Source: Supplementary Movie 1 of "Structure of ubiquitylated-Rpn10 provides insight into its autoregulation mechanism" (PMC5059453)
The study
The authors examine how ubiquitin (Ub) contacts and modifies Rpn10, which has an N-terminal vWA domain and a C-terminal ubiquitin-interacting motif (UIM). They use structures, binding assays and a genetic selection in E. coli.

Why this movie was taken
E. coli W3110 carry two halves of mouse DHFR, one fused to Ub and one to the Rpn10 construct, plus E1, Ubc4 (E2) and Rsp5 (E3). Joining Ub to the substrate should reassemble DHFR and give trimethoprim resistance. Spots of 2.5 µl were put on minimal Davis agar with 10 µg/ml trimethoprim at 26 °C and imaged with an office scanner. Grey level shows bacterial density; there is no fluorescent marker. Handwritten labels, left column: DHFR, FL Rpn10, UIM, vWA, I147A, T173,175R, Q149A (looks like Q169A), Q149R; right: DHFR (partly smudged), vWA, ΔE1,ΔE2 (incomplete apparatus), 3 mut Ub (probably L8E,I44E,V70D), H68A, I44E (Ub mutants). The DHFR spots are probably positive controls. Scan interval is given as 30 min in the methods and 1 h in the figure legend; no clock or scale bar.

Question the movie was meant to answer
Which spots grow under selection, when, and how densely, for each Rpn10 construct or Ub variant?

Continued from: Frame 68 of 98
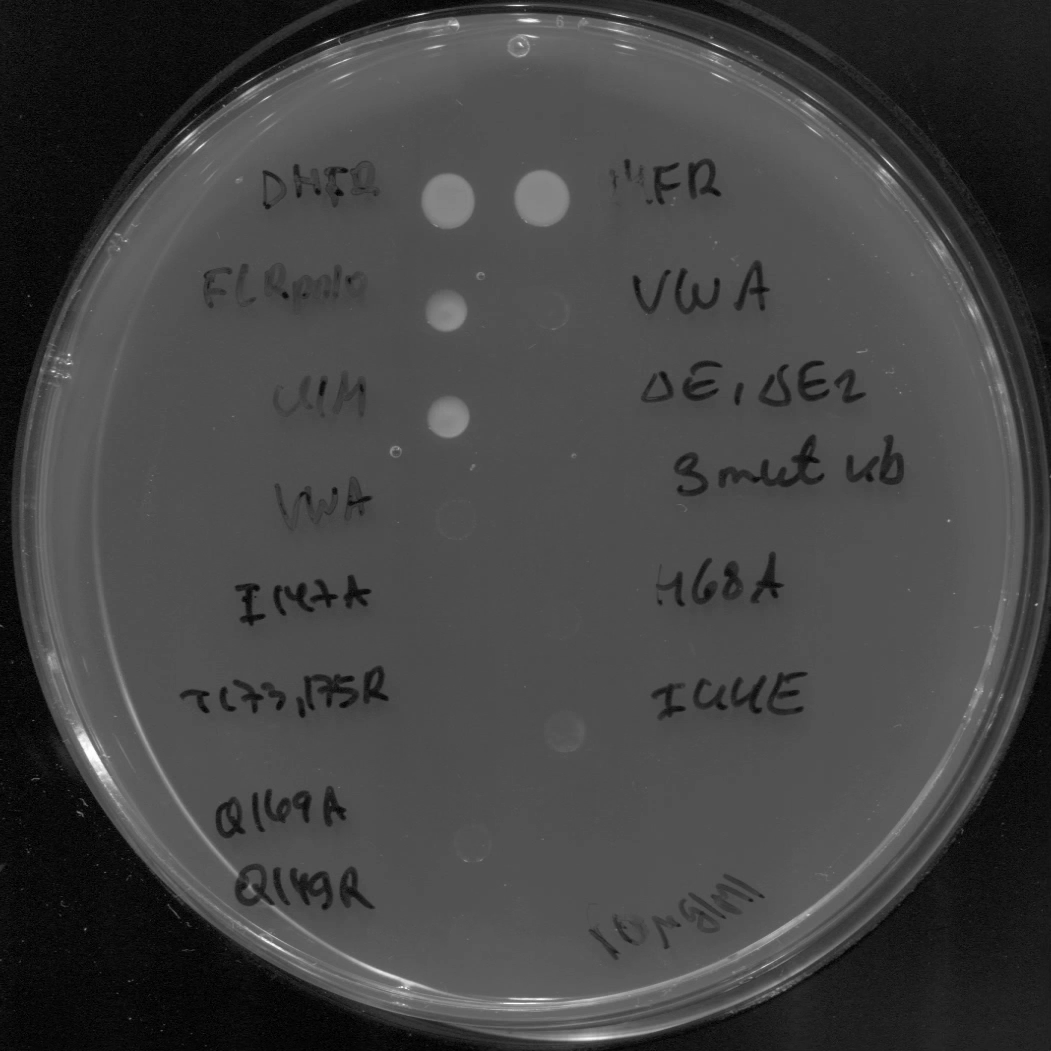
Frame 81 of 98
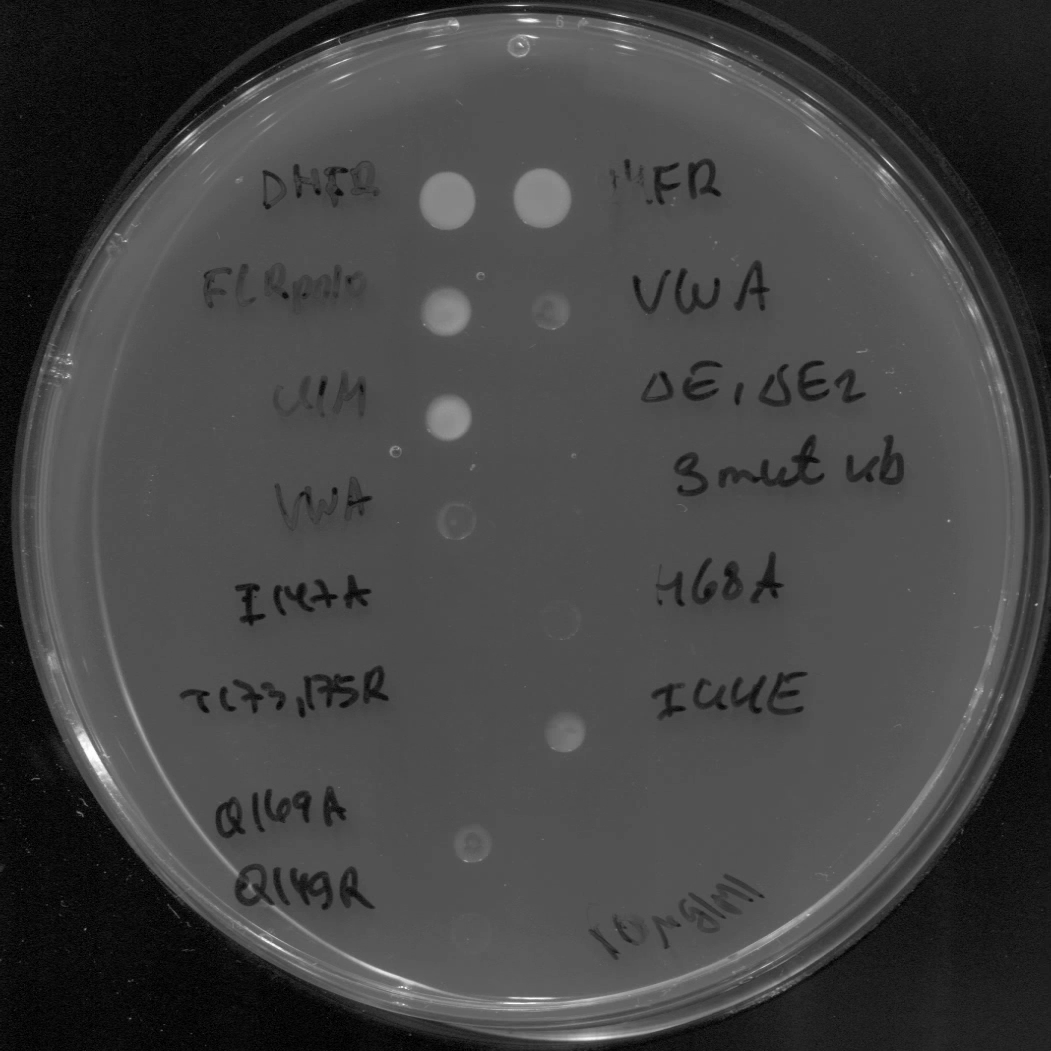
The vWA strains now outgrow trimethoprim steadily, so their slow supply of reassembled DHFR evidently sustains division. By about 40 or 80 h after the first scan, both wild-type rings have sharpened, and the right one is filling in faster. Their density has doubled about every 7 scans (3.5 or 7 h), against 4 to 5 for FL Rpn10 and UIM when they were equally faint, so lacking the UIM seems to slow growth as well as delay it. If the two vWA spots are replicates, inoculum or drying alone can produce the gap between them, so small rankings are unsafe. UIM, and less clearly FL Rpn10, now scatter slightly more light than the controls.

Q149A matches the vWA range, with a dense rim and centre, whereas Q149R is only a barely visible film. A bulky, charged arginine there probably hinders Ub contact more than alanine does. I147A and T173,175R remain blank, strengthening the case that these residues support vWA modification, although expression or folding could also be impaired.

H68A stays a faint ring while I44E thickens clearly. ΔE1,ΔE2 still shows no growth, which argues against simple binding being enough for rescue. Triple-mutant Ub forms no film either, but a single, very faint speck is just emerging there, perhaps one growing colony.

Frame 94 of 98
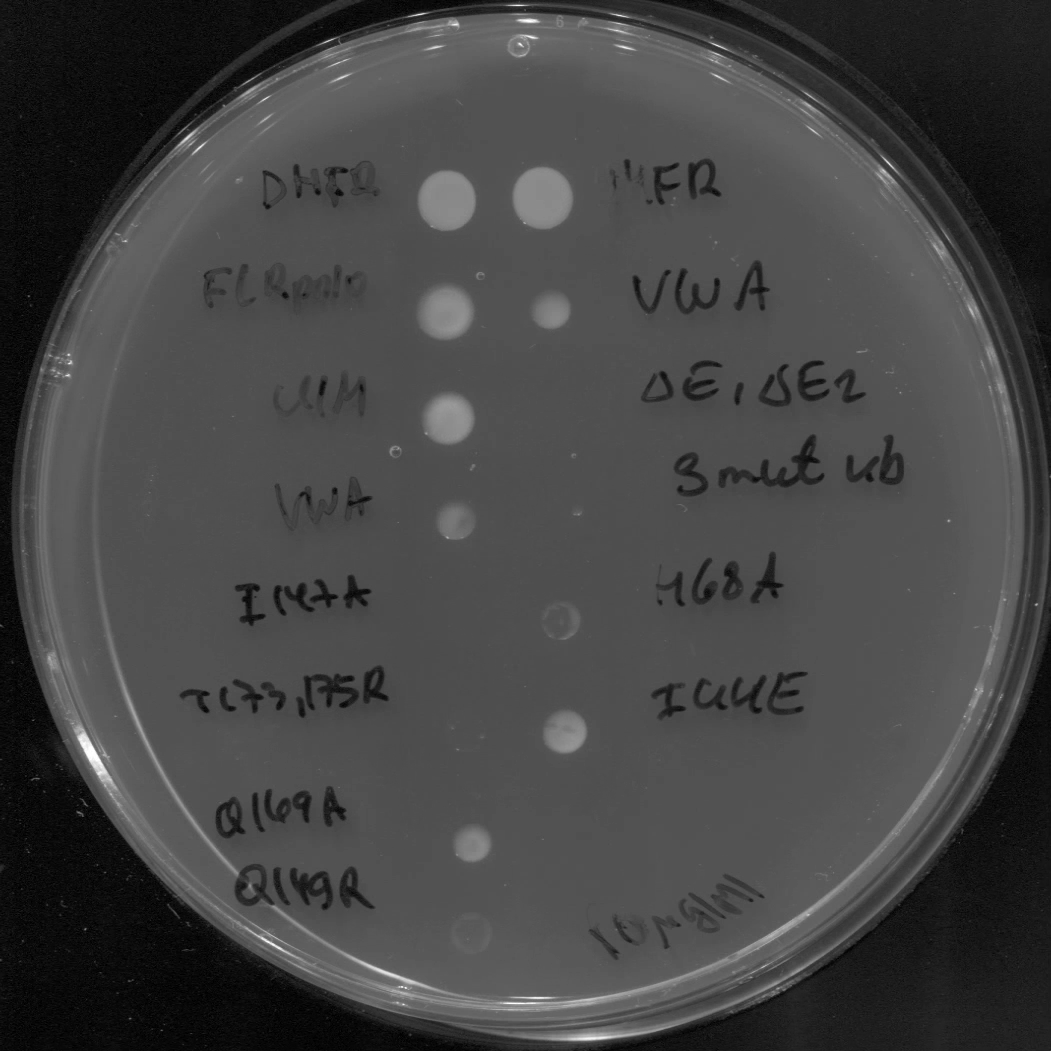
The wild-type vWA and Q149A populations, though still well short of the UIM-bearing strains, have turned rings into filled discs by about 46 or 93 h. Even slow conjugation therefore seems to assemble enough DHFR to sustain division. Q149A keeps pace with wild-type vWA, so losing the glutamine side chain costs little here, whereas Q149R is only now a clear but sparse ring, strengthening the case that arginine obstructs Ub contact.

H68A has sharpened but remains far behind I44E, which is now nearly as dense as the controls. Because I44E should damage the patch, its lead still needs a check on expression or resistance.

At the triple-mutant Ub position the single speck has brightened several-fold. An isolated colony would suggest a rare trimethoprim-resistant cell rather than rescue of the whole population. T173,175R has produced about three separate specks on the outline of its drop and almost no film between them, so a few cells are founding colonies while most do not multiply visibly; I147A and ΔE1,ΔE2 remain blank. FL Rpn10 has widened by about an eighth and UIM by about a tenth, with the controls spreading less, probably as edge cells reach fresh nutrients.

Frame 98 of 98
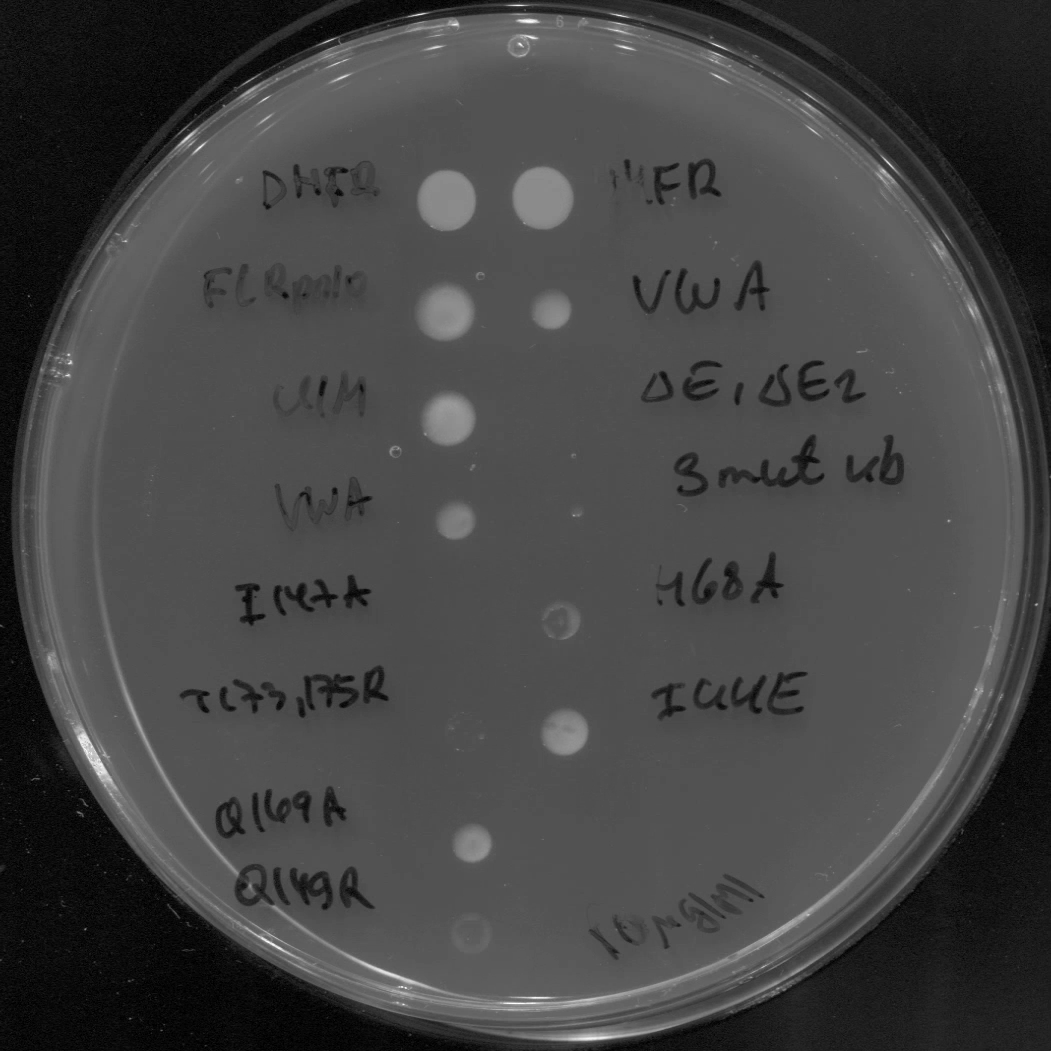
The weaker strains are still gaining ground on trimethoprim as the record ends, about 48.5 h or 97 h after the first scan. At T173,175R the separate colonies have grown, one or two more have appeared, and a faint trace of film now joins them along the drop's outline. A few cells are therefore multiplying, perhaps through residual Ub transfer that only some sustain, though resistant survivors could also found such colonies. The substitution impairs rescue without clearly abolishing it, while I147A stays blank and looks most severe.

Left vWA gains about 30% in density and Q149A nearly 20%, Q149R remains a thin film, and H68A gains more than half but stays far behind I44E. The controls and UIM-bearing strains barely change, probably near local nutrient limits.

ΔE1,ΔE2 still shows no film, supporting dependence on the conjugation enzymes. Triple-mutant Ub shows only its speck, slightly larger, which still fits rare resistance better than population-wide rescue. All these strains grow to similar density on the companion plate without trimethoprim, so general sickness is unlikely to explain the blanks, but expression and folding of the fusions were not measured here.

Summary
These E. coli need working mouse DHFR to replace their own trimethoprim-blocked enzyme. In the test strains, E1, Ubc4 and Rsp5 should supply it by joining Ub to Rpn10, letting the DHFR halves fold together. Times below are for 30 min or 1 h scans.

Both DHFR controls became detectable by about 7.5 or 15 h and were clear discs by 14 or 28 h, so the plate supported growth. FL Rpn10 and UIM emerged at about 17 or 34 h, followed by a faint I44E patch by 27 or 54 h. Wild-type vWA, Q149A and H68A were rings by 33.5 or 67 h, Q149R was visible by 40 or 80 h, and T173,175R gave a few colonies from about 43.5 or 87 h. At 48.5 or 97 h, I147A and ΔE1,ΔE2 remained blank and triple-mutant Ub had only a speck. Once faintly visible, FL Rpn10 and UIM doubled in density every 4 to 5 scans, close to the controls, while vWA took about 7. The sequence fits DHFR supply rising with conjugation efficiency, but enzyme and conjugates were not measured. Without trimethoprim, on the companion plate, all strains appear at nearly the same time and reach similar density, so the differences here depend on the drug.

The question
The movie answers which spots grow, and in what order, clearly; absolute timing and mechanism only partly. Frame 16 shows only the controls; frame 42 adds FL Rpn10 and UIM. Frame 81 separates wild-type vWA and Q149A from barely visible Q149R, with I147A and T173,175R blank. In frame 98 UIM scatters most light at its centre, then FL Rpn10, with the wider control discs and I44E close behind; Q149A and both vWA spots are somewhat lower; H68A is a ring; Q149R is thin and T173,175R only scattered colonies. I147A, ΔE1,ΔE2 and triple-mutant Ub form no film. The uncertain scan interval and Ub mutants' Rpn10 partner, plus mostly single spots, limit the ranking.

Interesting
I44E outgrows H68A by a wide margin (frames 81 and 98), although both alter the same Ub patch, and in another system I44A Ub abolished coupled monoubiquitylation (PMC6393609). H68 may matter more here, or I44E may be better expressed or carry resistance. Their rows are written in the opposite order on the companion plate, so a swap should also be excluded. I am confident of the difference, not its cause. Sequenced replicate spots with a matched Rpn10 partner, immunoblots for conjugates and an E1-deleted I44E strain would test it.

The triple-mutant Ub speck (from about frame 80) and the separate T173,175R colonies (frames 88 to 98) show that few cells multiply. These could be resistant mutants or cells with unusually high conjugate levels. Confidence in the colonies is good, in their cause low. Restreaking, plasmid curing and sequencing the chromosomal DHFR gene, folA, would distinguish them.

From about frame 68, FL Rpn10 and UIM widen by roughly a quarter to a third and keep a thinner, sloping margin around a dense core; the controls also spread. Edge cells may be using fresh nutrients, or a faster-growing subpopulation may be spreading. The widening is clear, the cause uncertain. Competing edge and core isolates under trimethoprim would test for heritable differences.

